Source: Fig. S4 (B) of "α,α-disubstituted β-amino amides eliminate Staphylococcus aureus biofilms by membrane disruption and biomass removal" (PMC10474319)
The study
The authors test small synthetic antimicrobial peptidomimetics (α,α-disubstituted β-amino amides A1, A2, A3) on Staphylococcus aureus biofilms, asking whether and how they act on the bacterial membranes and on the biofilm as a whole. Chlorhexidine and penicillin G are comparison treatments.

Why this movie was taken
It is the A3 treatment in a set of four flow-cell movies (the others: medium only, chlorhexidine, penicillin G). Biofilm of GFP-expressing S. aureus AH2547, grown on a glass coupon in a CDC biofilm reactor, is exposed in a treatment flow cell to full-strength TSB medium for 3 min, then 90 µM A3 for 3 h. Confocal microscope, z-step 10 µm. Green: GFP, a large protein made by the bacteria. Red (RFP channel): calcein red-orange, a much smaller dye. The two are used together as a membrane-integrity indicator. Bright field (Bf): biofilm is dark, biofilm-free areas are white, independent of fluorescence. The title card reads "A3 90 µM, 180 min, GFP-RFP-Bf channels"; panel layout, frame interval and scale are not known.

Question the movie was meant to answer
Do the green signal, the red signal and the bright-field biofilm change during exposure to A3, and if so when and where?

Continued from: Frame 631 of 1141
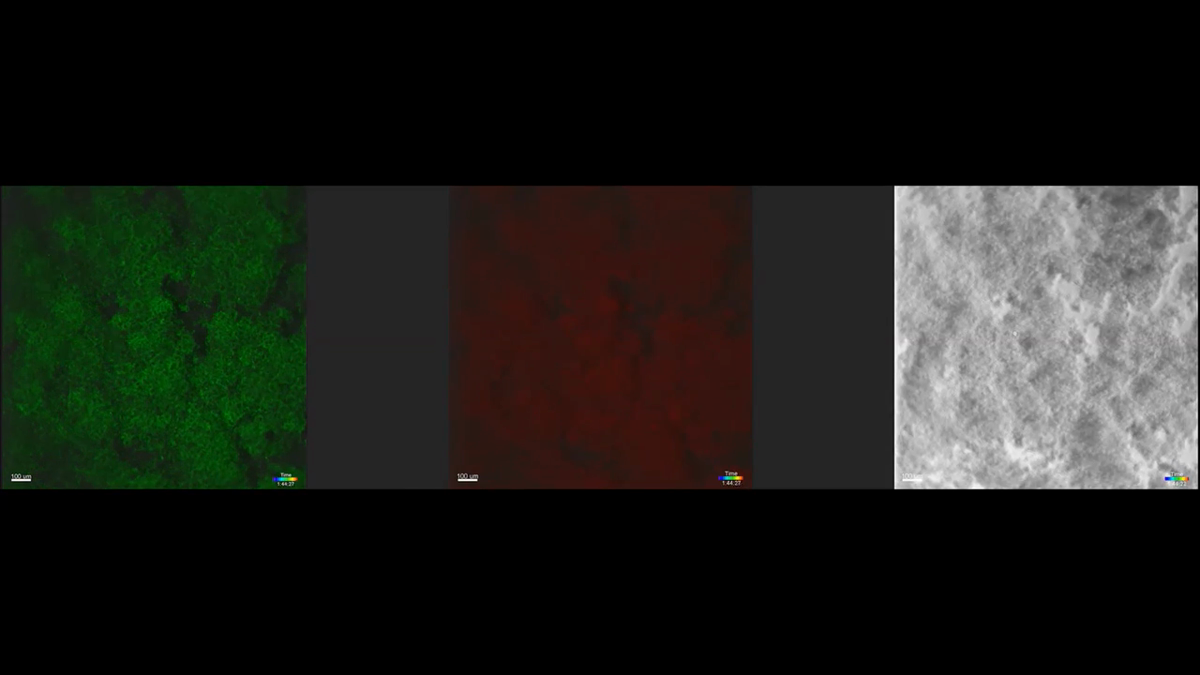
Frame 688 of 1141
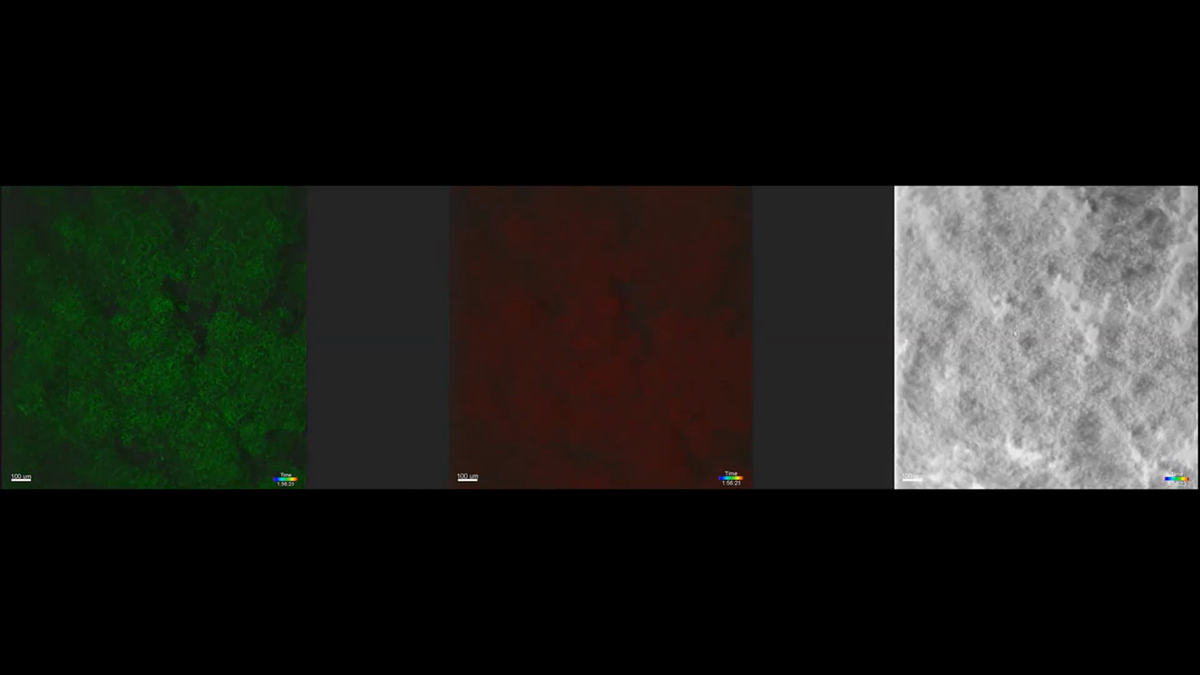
The bacteria continue to lose GFP, gradually and without a step, over about 12 minutes to roughly 1 h 56 min on the movie's clock. The upper sheet and left side approach the darkness of the gaps, while compact clusters beside the central gap dim but remain distinct. The small islet within the gap also keeps some signal, so its cocci or their GFP still have not washed away.

GFP is a stable protein, so this loss probably reflects continued leakage or lysis. Cells drained of energy might also stop making GFP, leaving bleaching unopposed; that could add to the slow decline. Calcein is now so close to the gap level that it can say little more about new small lesions.

Bright field keeps the same gaps and mottled biomass, with at most slight further paling. Cells are therefore losing signal much faster than the biofilm is losing material, and the matrix still appears to hold it on the glass.

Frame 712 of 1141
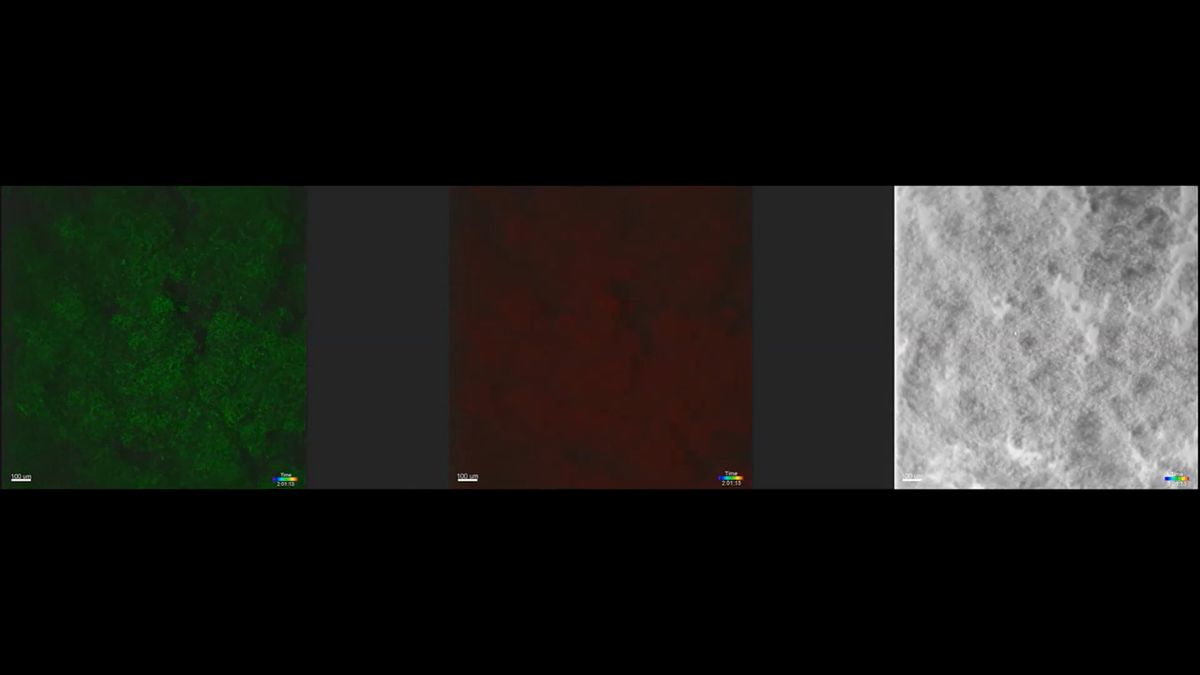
The bacteria lose only a little more GFP over these five minutes, to about 2 h 1 min on the movie's clock, so the decline continues without any sudden failure. The compact clusters beside the central gap dim slightly along with the sheet around them, and the small islet in the gap fades but stays in place. Even the cocci that held GFP longest are therefore not fully protected; they are probably losing it later or more slowly, through leakage or lysis, with bleaching possibly adding to so small a change.

Calcein remains close to the gap level, with at most a slight further fall. In bright field the dense upper patch, although paler than at its darkest, is still darker than its neighbours, and the gaps keep their shapes. Much of the biomass thus remains attached about two hours into A3, which fits damage to the cells more than breakdown of the matrix.

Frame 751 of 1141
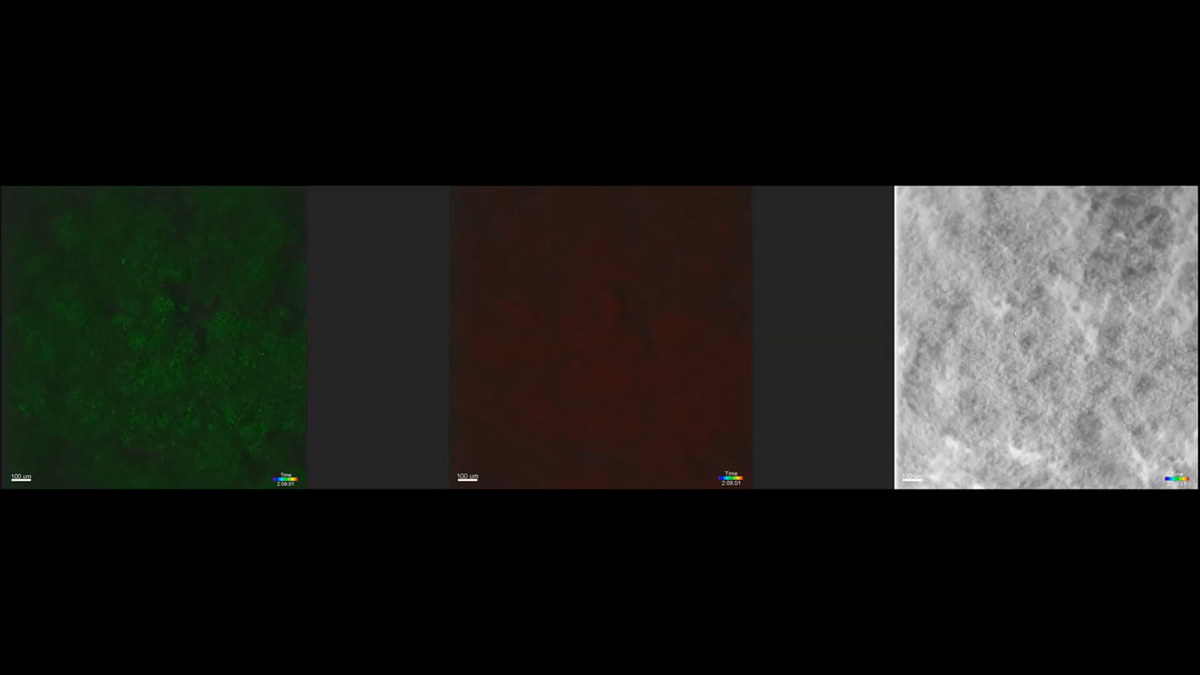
The biofilm opens its first clear local breach at the lower left, while its bacteria keep losing GFP, to about 2 h 9 min on the movie's clock. Within a minute or so, at about 2 h 3 min, a pale spot appears there in bright field and a small dark clump forms just above it; the spot stays open. Paired pale and dark areas suggest that biomass was pulled or folded aside rather than only emptied in place. A tiny pale spot also appears within the dense upper patch, possibly a similar loosening on a smaller scale. The main outlines persist, so this is local slackening, not detachment of the sheet.

Compact clusters to either side of the central gap still stand out in GFP, but the sheet below them loses much of its speckle and blends into a dim, even haze. The last GFP-rich groups of cocci are thus shrinking in number or emptying, as continued leakage or lysis would produce, though out-of-focus light and video compression, which smooths faint texture, could also give the haze. Calcein falls slightly further, and the central gap can still just be made out.

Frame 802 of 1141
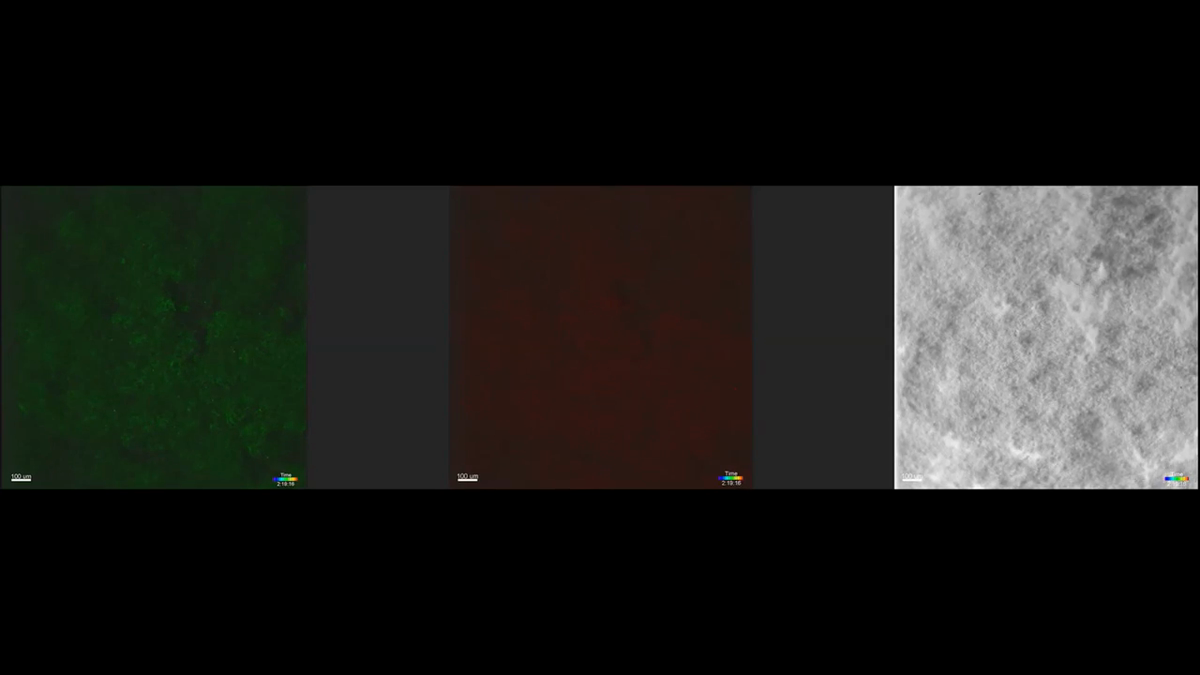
The biofilm gives way mechanically in more small places, while its bacteria keep losing GFP, to about 2 h 19 min on the movie's clock. At around 2 h 12 min a small dark clump appears beside a new pale spot left of the central gap. Some five minutes later, the lower edge of the dense upper patch abruptly opens a pale hole that then widens slightly, and the biomass just above it darkens. Paired pale and dark areas again suggest that biomass was pulled or folded onto its neighbour rather than all washed away.

This edge belongs to the upper sheet, whose cocci had by then lost about nine tenths of their GFP, so local loss of cohesion follows cell damage. Lysis may be weakening attachment there, with flow tugging at it, though biofilms can also shed spontaneously.

GFP and calcein fade smoothly through both events, and the main gaps persist, so these small shifts cannot explain the sheet-wide signal loss.

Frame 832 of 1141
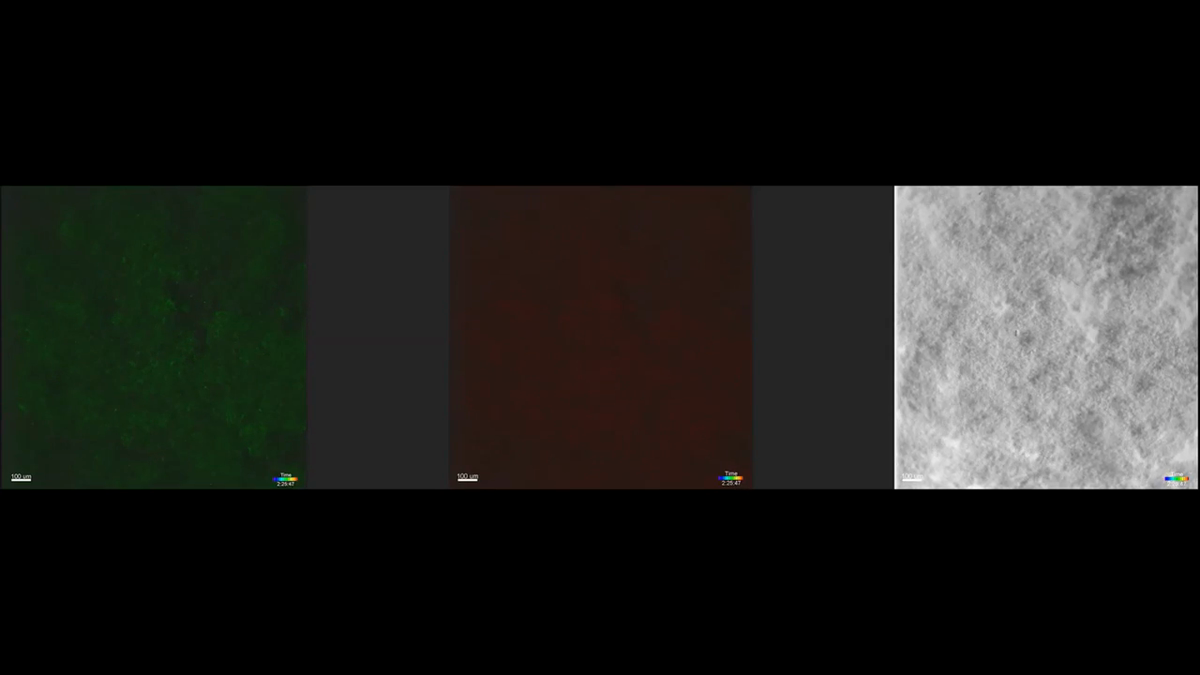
The biofilm's loosened edge shifts for a few minutes and then settles without breaking away, while the bacteria lose still more GFP, to about 2 h 26 min on the movie's clock. The pale hole below the dense upper patch first lengthens upward, then dulls and partly fills, as the dark biomass above it spreads out again. Its matrix is therefore probably loose and deformable but still cohesive, since this opening does not progress to detachment.

Other gaps also become less bright, perhaps because slackened matrix or cell debris spreads into them, although a focus or illumination change could do the same. The central gap and its islet of cocci stay in place.

GFP persists in fewer, fainter specks in the compact clusters, consistent with continued leakage or lysis. Calcein now barely distinguishes biomass from gap, so it reveals little more about membrane damage.

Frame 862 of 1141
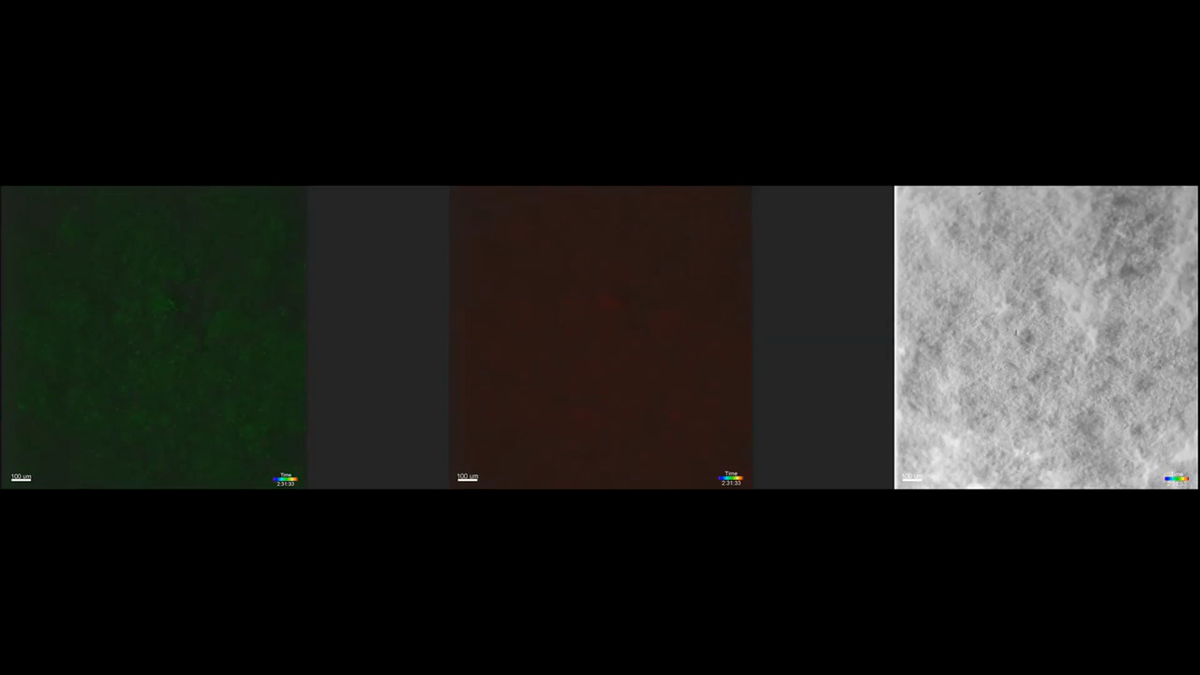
The last GFP-holding cocci are emptying: over nearly six minutes, to about 2 h 32 min on the movie's clock, the compact clusters lose more of their remaining specks and approach the dimness of the upper sheet. Less than a tenth of the starting GFP is left anywhere. The clusters that looked brightest had led only by minutes when judged against their own starts, so they are reaching the same end state as the rest, and their cells seem to have differed slightly in how soon they failed rather than in whether they could resist. Continued leakage or lysis fits this, with compression probably erasing some of the faintest specks.

The central gap is now only faintly darker than the biomass in GFP and calcein, so neither marker can resolve much further membrane damage.

Most of the biofilm holds still in bright field. The loosened edge below the dense upper patch stays settled, and a small dark clump in the lower sheet keeps its place and shape. The exception is the lower-left margin, which goes on paling somewhat faster than the rest. Elsewhere the drained cells, or their walls and matrix, remain anchored to the glass, and loss of contents still far outpaces loss of biomass.

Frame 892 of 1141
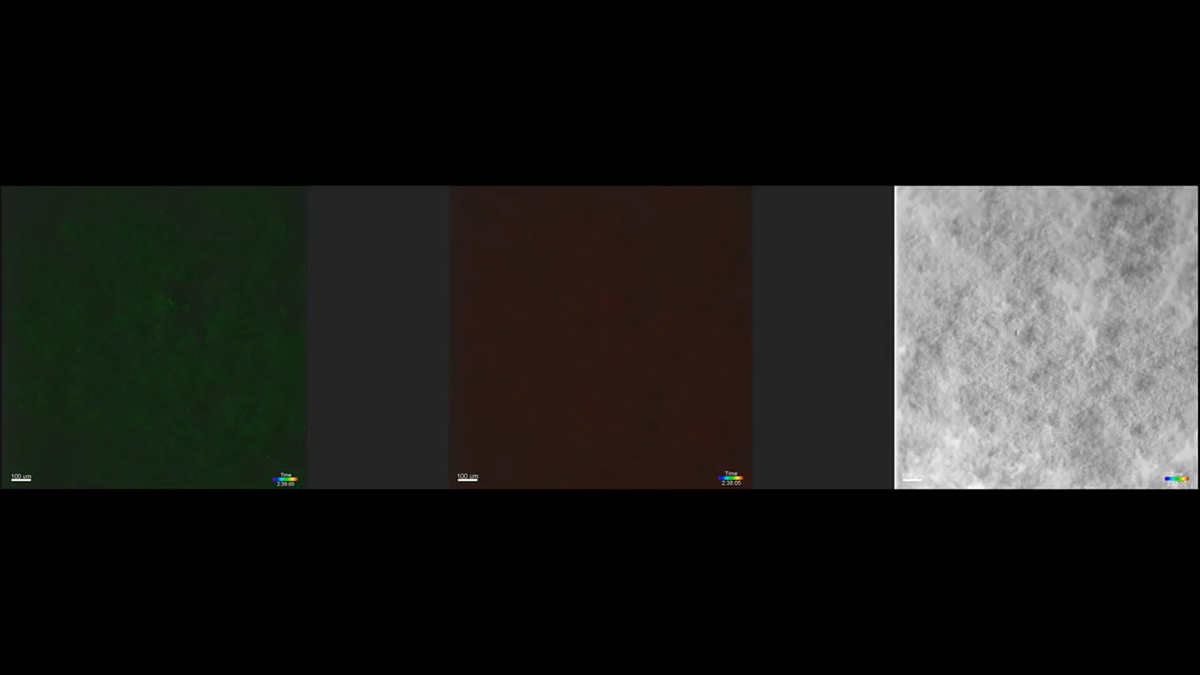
The biofilm is now slackening on a fine scale, while its bacteria have little signal left to lose, at about 2 h 38 min on the movie's clock. Over these six or so minutes, small bright-field openings near the lower edge gradually dull and partly fill, while the lower-left margin keeps paling. A dark clump left of the central gap, steady until now, stays in place but becomes less compact and sends a short dark streak toward the gap. Biomass is probably creeping or being tugged by flow within a softened matrix, as the edge of the dense upper patch did earlier, but no piece is seen to leave. A small focus drift could explain some of the change in grain, though less easily the clump's new outline.

GFP fades only slightly, leaving its clearest remnant in the compact cluster left of the central gap, where a few cocci, or protein trapped in their walls and matrix, still hold out. Calcein is essentially unchanged.

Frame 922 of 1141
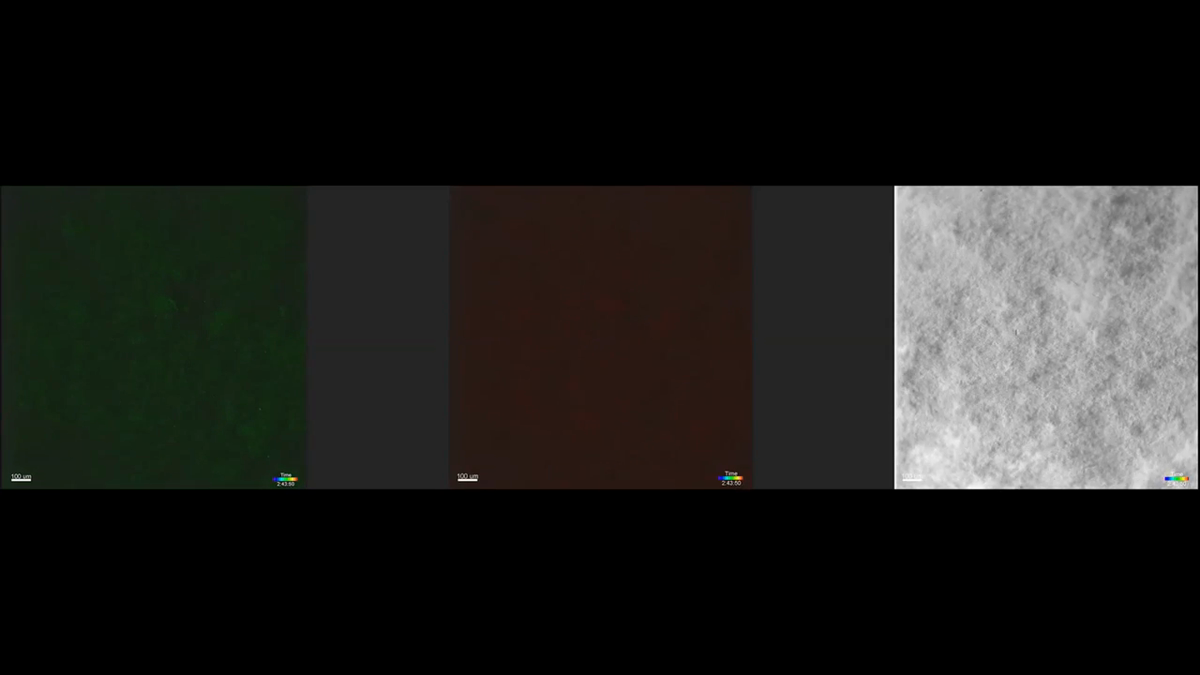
The biofilm is now losing or thinning a little of its biomass at the lower left, while most of the sheet stays anchored, to about 2 h 44 min on the movie's clock. Within roughly a minute early in this interval, a pale gap there widens toward the bottom edge in bright field, and it stays open instead of refilling like the opening below the dense upper patch. A few cell remnants and their matrix have probably slid aside or washed off, though no departing piece can be followed.

Soon afterwards, the dark clump left of the central gap pales and spreads. The whole field shifts by only a few micrometres over these minutes, far less than the clump's size, so sideways drift cannot be the cause; local loosening or further loss of scattering cell contents would fit, with a slow focus change still possible.

GFP fades slightly more, including its remnant in the compact cluster left of the gap, while calcein is unchanged. The dense upper patch persists, so cohesion is failing only locally, long after most marker was lost. Lysis may be weakening the matrix, but ordinary shedding under flow remains possible.

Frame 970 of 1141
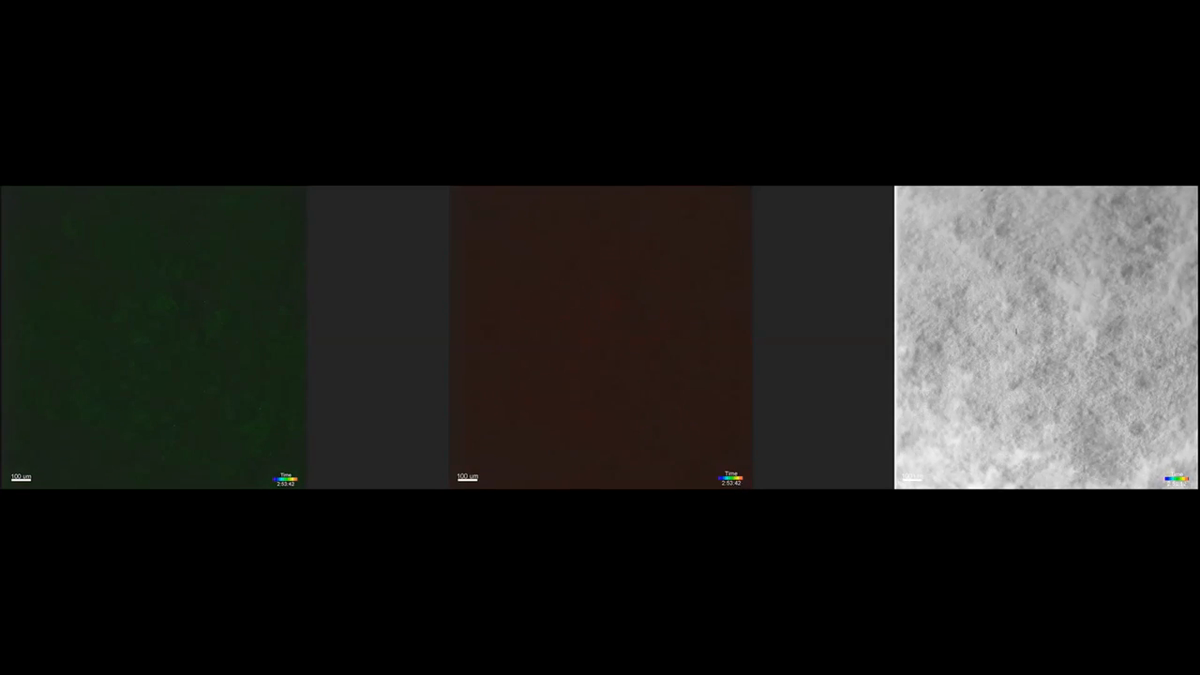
The biofilm thins or loosens along its lower margin faster than before, though without a sudden break, over about ten minutes to roughly 2 h 54 min on the movie's clock. The pale area at the lower left extends upward into the sheet and along the bottom edge in bright field, growing from about half to nearly three quarters of that corner, and its borders become diffuse. No piece visibly tears away, so the drained cells and softened matrix are probably eroding or spreading in small amounts. A small dark clump also gathers in the lower left sheet and persists, lengthening toward the end, which suggests that some biomass is being rearranged rather than lost.

The bright-field grain softens over the same period, so a slow focus change could add to the blurred borders, but it would not by itself make one corner pale so much more than the rest.

GFP fades a little more, leaving only a faint trace around the central gap, while calcein is unchanged. The dense upper patch remains attached, though more mottled, so cohesion is still failing only locally.

